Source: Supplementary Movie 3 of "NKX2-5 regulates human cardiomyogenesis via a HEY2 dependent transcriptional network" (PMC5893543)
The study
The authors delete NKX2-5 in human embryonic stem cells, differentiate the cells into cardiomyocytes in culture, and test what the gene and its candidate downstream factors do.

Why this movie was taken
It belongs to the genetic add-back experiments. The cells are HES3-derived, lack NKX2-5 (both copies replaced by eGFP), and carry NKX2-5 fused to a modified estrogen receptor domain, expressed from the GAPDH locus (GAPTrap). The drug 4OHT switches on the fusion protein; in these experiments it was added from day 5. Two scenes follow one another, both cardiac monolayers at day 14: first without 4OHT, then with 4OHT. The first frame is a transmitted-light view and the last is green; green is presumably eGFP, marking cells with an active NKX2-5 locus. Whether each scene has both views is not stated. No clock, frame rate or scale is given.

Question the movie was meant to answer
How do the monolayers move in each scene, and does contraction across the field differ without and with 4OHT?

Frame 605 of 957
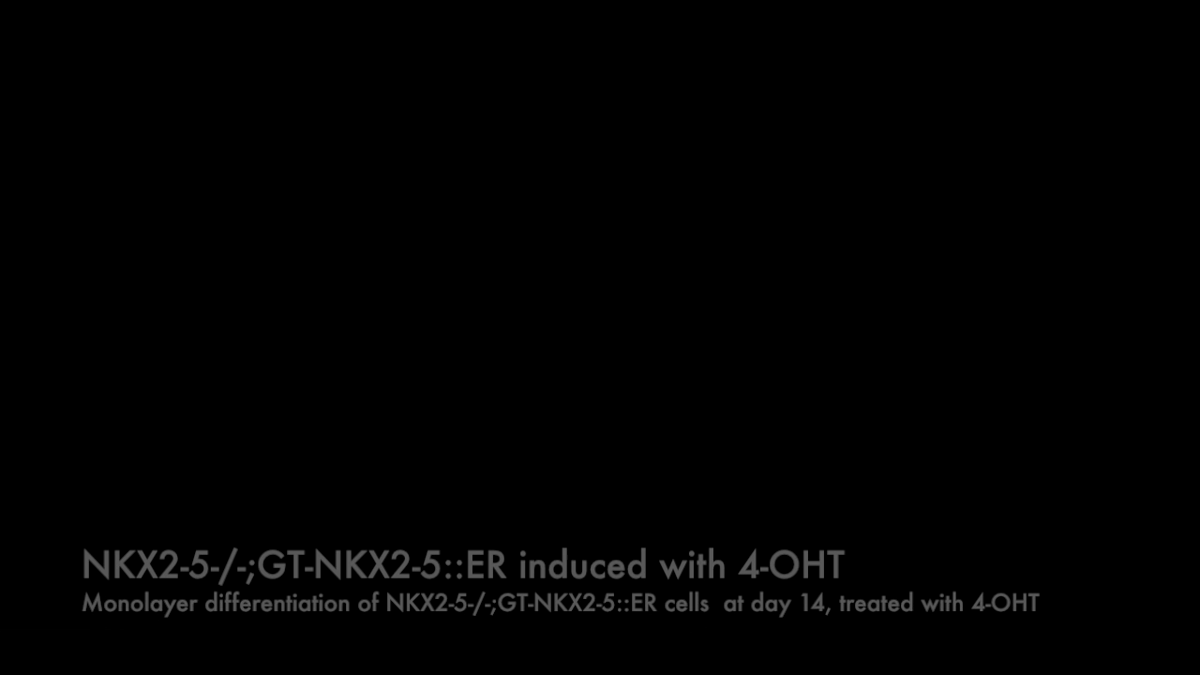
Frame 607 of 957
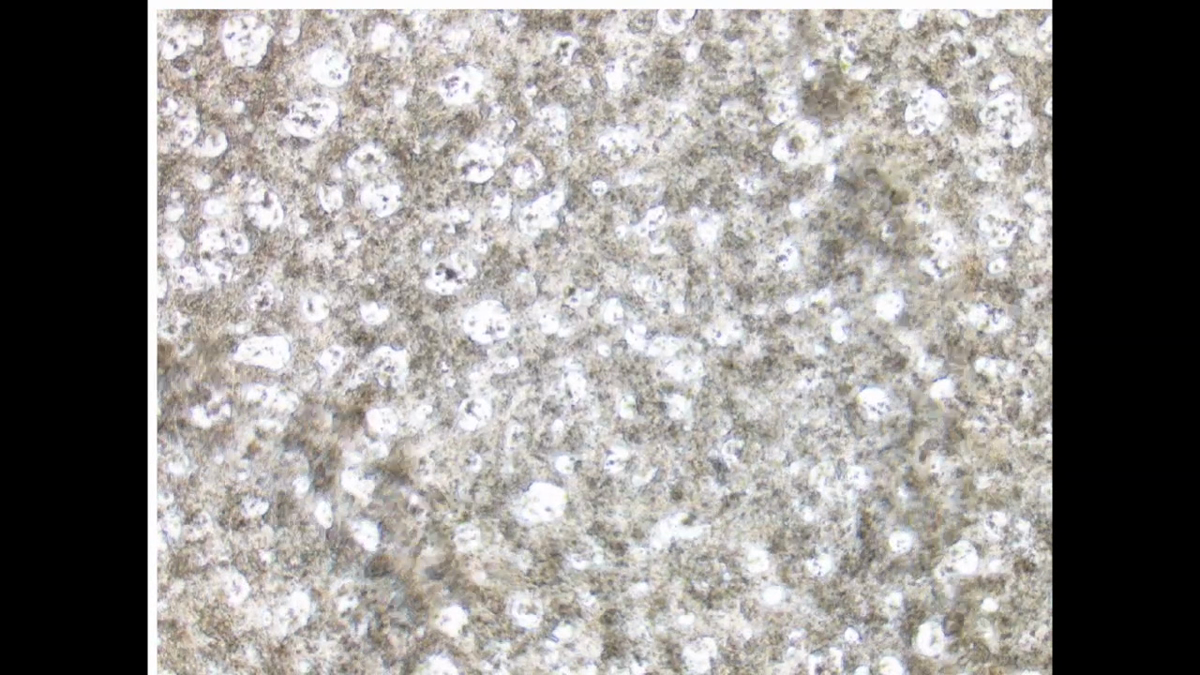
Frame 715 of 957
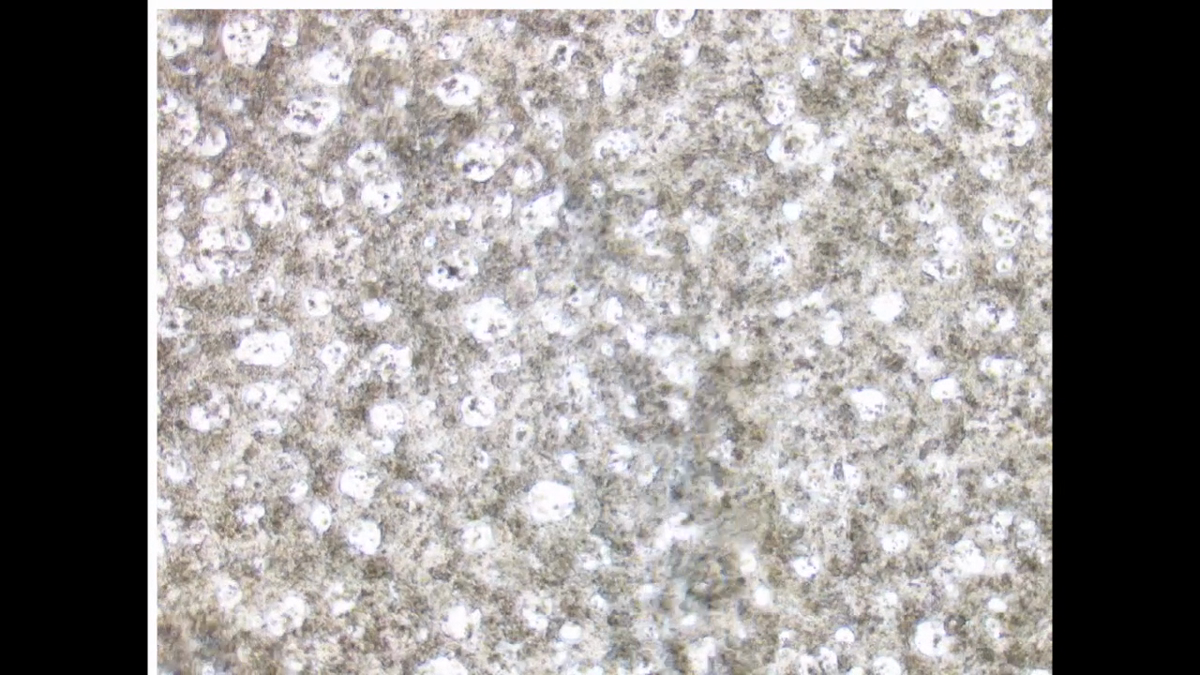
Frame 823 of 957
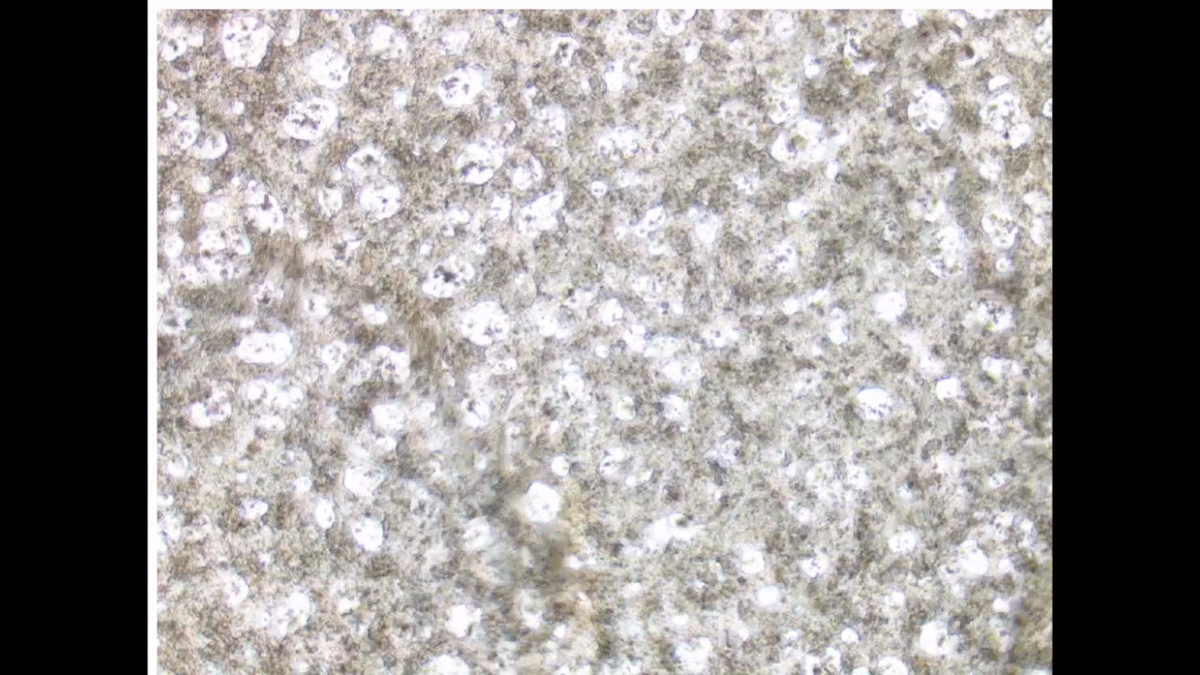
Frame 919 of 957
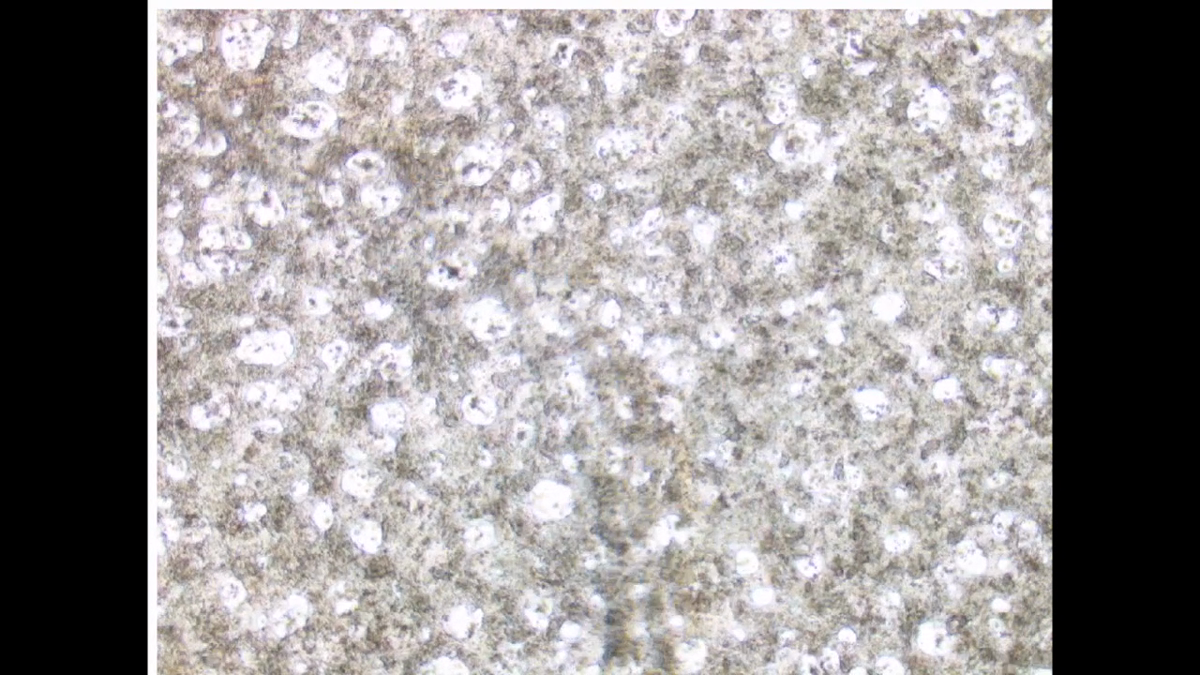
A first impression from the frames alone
Successive contraction fronts lie too close together for ordinary cardiac conduction. Seen: two fronts often share the field about half a field apart, for example at 607, 687, 735, 808 and 857, and a new one comes about every 42 frames. Known: a front cannot follow another more closely than conduction speed times the refractory time. At the tens of millimetres per second reported for human stem-cell-derived heart sheets, and a refractory time of a fifth of a second or more, fronts should be several millimetres apart. Inference: the many gaps are each only about a twentieth of the field wide, so a field large enough for that spacing would need gaps several hundred micrometres across, which seems unlikely. The rescued sheet may therefore conduct far more slowly than a mature sheet, through poor coupling or weak sodium current. A slower relay, such as intercellular calcium waves or stretch-triggered contraction, is also possible. Restored order need not mean normal conduction.

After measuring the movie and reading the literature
Rescued heart-cell sheet carries unusually slow contraction waves
In one filmed sheet with NKX2-5 switched back on, contraction spreads as orderly rings so slow that the next beat sets off while the last is still crossing the view (6 of 6 tracked rings), so order is seen without simultaneous beating; the cause is untested.

This is one rescued field, with no scale, clock or electrical recording, so cause and exact speed are untested. What is seen is firm. With NKX2-5 activity switched on, the sheet contracts as a train of rings spreading from near the lower-left corner. All 6 of 6 rings followed from corner to corner were still crossing when the next began. The beat repeats every 42 file frames (autocorrelation 0.94), each of 4182 sites is compressed once per beat, and fronts move at 11-16 px per frame, 0.42-0.61 of a field apart depending on method. The map hardly changes through the scene (coherence 0.997), and its pattern returns in the green clip, which is shorter than one beat. About 14 camera images per beat make aliasing implausible. The first reader's observation is right.

The interpretation is partly right. No refractory limit is broken: spacing is speed times beat interval, and it is short because speed is low. If playback is real time, the beat is 36-43 per minute, near the paper's 33-37. Cell sizes suggest a 2-3 mm field and about 1 mm/s (inferred). The nearest known work, day-18 human sheets with circular fronts, gives 35 mm/s; matching it would need a field about 9 cm wide.

The controls temper the claim. In the one heterozygous field a single front crosses at 116 or about 52 px per frame, depending on method. After likely magnification the rescue is 1.3 to 4 times slower, and the control itself may manage only 1.5-3.5 mm/s. Local speed in the untreated field is similar to 4OHT by one measure. Slow travel may therefore belong to these young, gap-riddled cultures rather than to incomplete rescue.

Weak coupling or excitability is favoured but inferred: nulls have low CX43, low SCN5A and slow upstrokes, and gene rescue is partial. Against it, CX43 is reported restored. A phase wave among self-beating cells, a calcium or stretch relay, and re-entry at the corner remain open.

The paper reports restored synchronicity, R2 about 0.37 against 0.69 in controls, and no wave or speed that I found. Here same-time strain correlation barely separates untreated from 4OHT, while allowing a delay does (about 0.6 against 0.87); my measure does not reproduce the paper's untreated value. In this field 4OHT goes with order plus delay, not simultaneity. Slow conduction in immature sheets is known, so this is a new case of a known kind.

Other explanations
1. Contraction plus relaxation front of one beat: rejected, one compression per cycle at 4182 of 4182 sites.
2. Aliasing or rolling shutter: rejected, about 14 samples per beat, curved near-vertical fronts. 3%.
3. Very large field or slowed playback: gap and cell sizes oppose the first; slowing enough to reach 35 mm/s implies a beat of many hundreds per minute. 5%.
4. Phase wave among weakly coupled self-beating cells, each on its own timer: fits the stable map; timing too coarse to test whether beat jitter travels with the wave. 20%.
5. Intercellular calcium waves or stretch-triggered relay: possible at about 1 mm/s; untested. 10%.
6. Re-entry round a hidden core: concentric fit and slow period favour a focus, but the centre is at the field corner. 10%.
7. Detours round gaps (about 28% of area): real, inferred to be far too small an effect.
These overlap and need not sum to 100%.
The refractory argument: no limit is broken. Spacing is speed x period; fronts are close because speed is low.

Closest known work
Nearest: PMC5339708 (opened): wild-type hESC-cardiomyocyte sheets show stable circular fronts from a pacemaker, about 35 mm/s at day 18 and 120 mm/s at day 28. Same: focal target waves, slower when immature. Differs: electrode array, later, more than ten-fold faster. Left as new: such waves, at an inferred 1 mm/s, in one NKX2-5 add-back sheet, and their effect on a same-time synchrony score.
PMC5893543 (opened): same movie; reports synchronicity, not fronts or speed.
PMC7511828 (opened): motion-vector contraction and relaxation waves in hiPSC sheets over 1.4 mm; no two successive fronts at once in passages read.
PMC4585316 (opened): mouse stem-cell strands 5.5 cm/s against 34.9 cm/s in primary cells; far faster.
PMC4201087 (opened): review; uncoupling slows and can stabilise propagation.
PMC5059139 (opened): mouse cardiac crescent, asynchronous oscillations then propagating calcium transients; no comparable speed in passages read.
PMC7210299 (opened): coupling of differentiating human cells by optical mapping; no NKX2-5.
Searches 18, 19, 22-24, 30-32, 37 found no speed map of an NKX2-5-rescued sheet.

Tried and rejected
Failed: unregularised flow; Movie 1 divergence maps (too noisy); exact scale.
Measurements against my reading: (a) control speed depends on method, 116 px/frame by motion-energy fit but 50-54 by mean phase gradient, so the rescue is anywhere from about 1.3 to 4 times slower than control after likely magnification; (b) untreated local speed 8.5 px/frame is close to 4OHT 10.6 by the same measure; (c) untreated is itself rhythmic (30.6-frame period, autocorrelation 0.81 at lag 30), not random; (d) same-time R2 barely separates the scenes; (e) plane-wave fit to the 4OHT scene is only 0.82 coherent, as fronts are curved; (f) the green 4OHT clip is under one beat.
Rejected: contraction-relaxation pair, aliasing, rolling shutter, centimetre field. The untreated map has 10 and 7 phase singularities and agrees only 0.35 between its views, so its wavelength was not read as conduction.

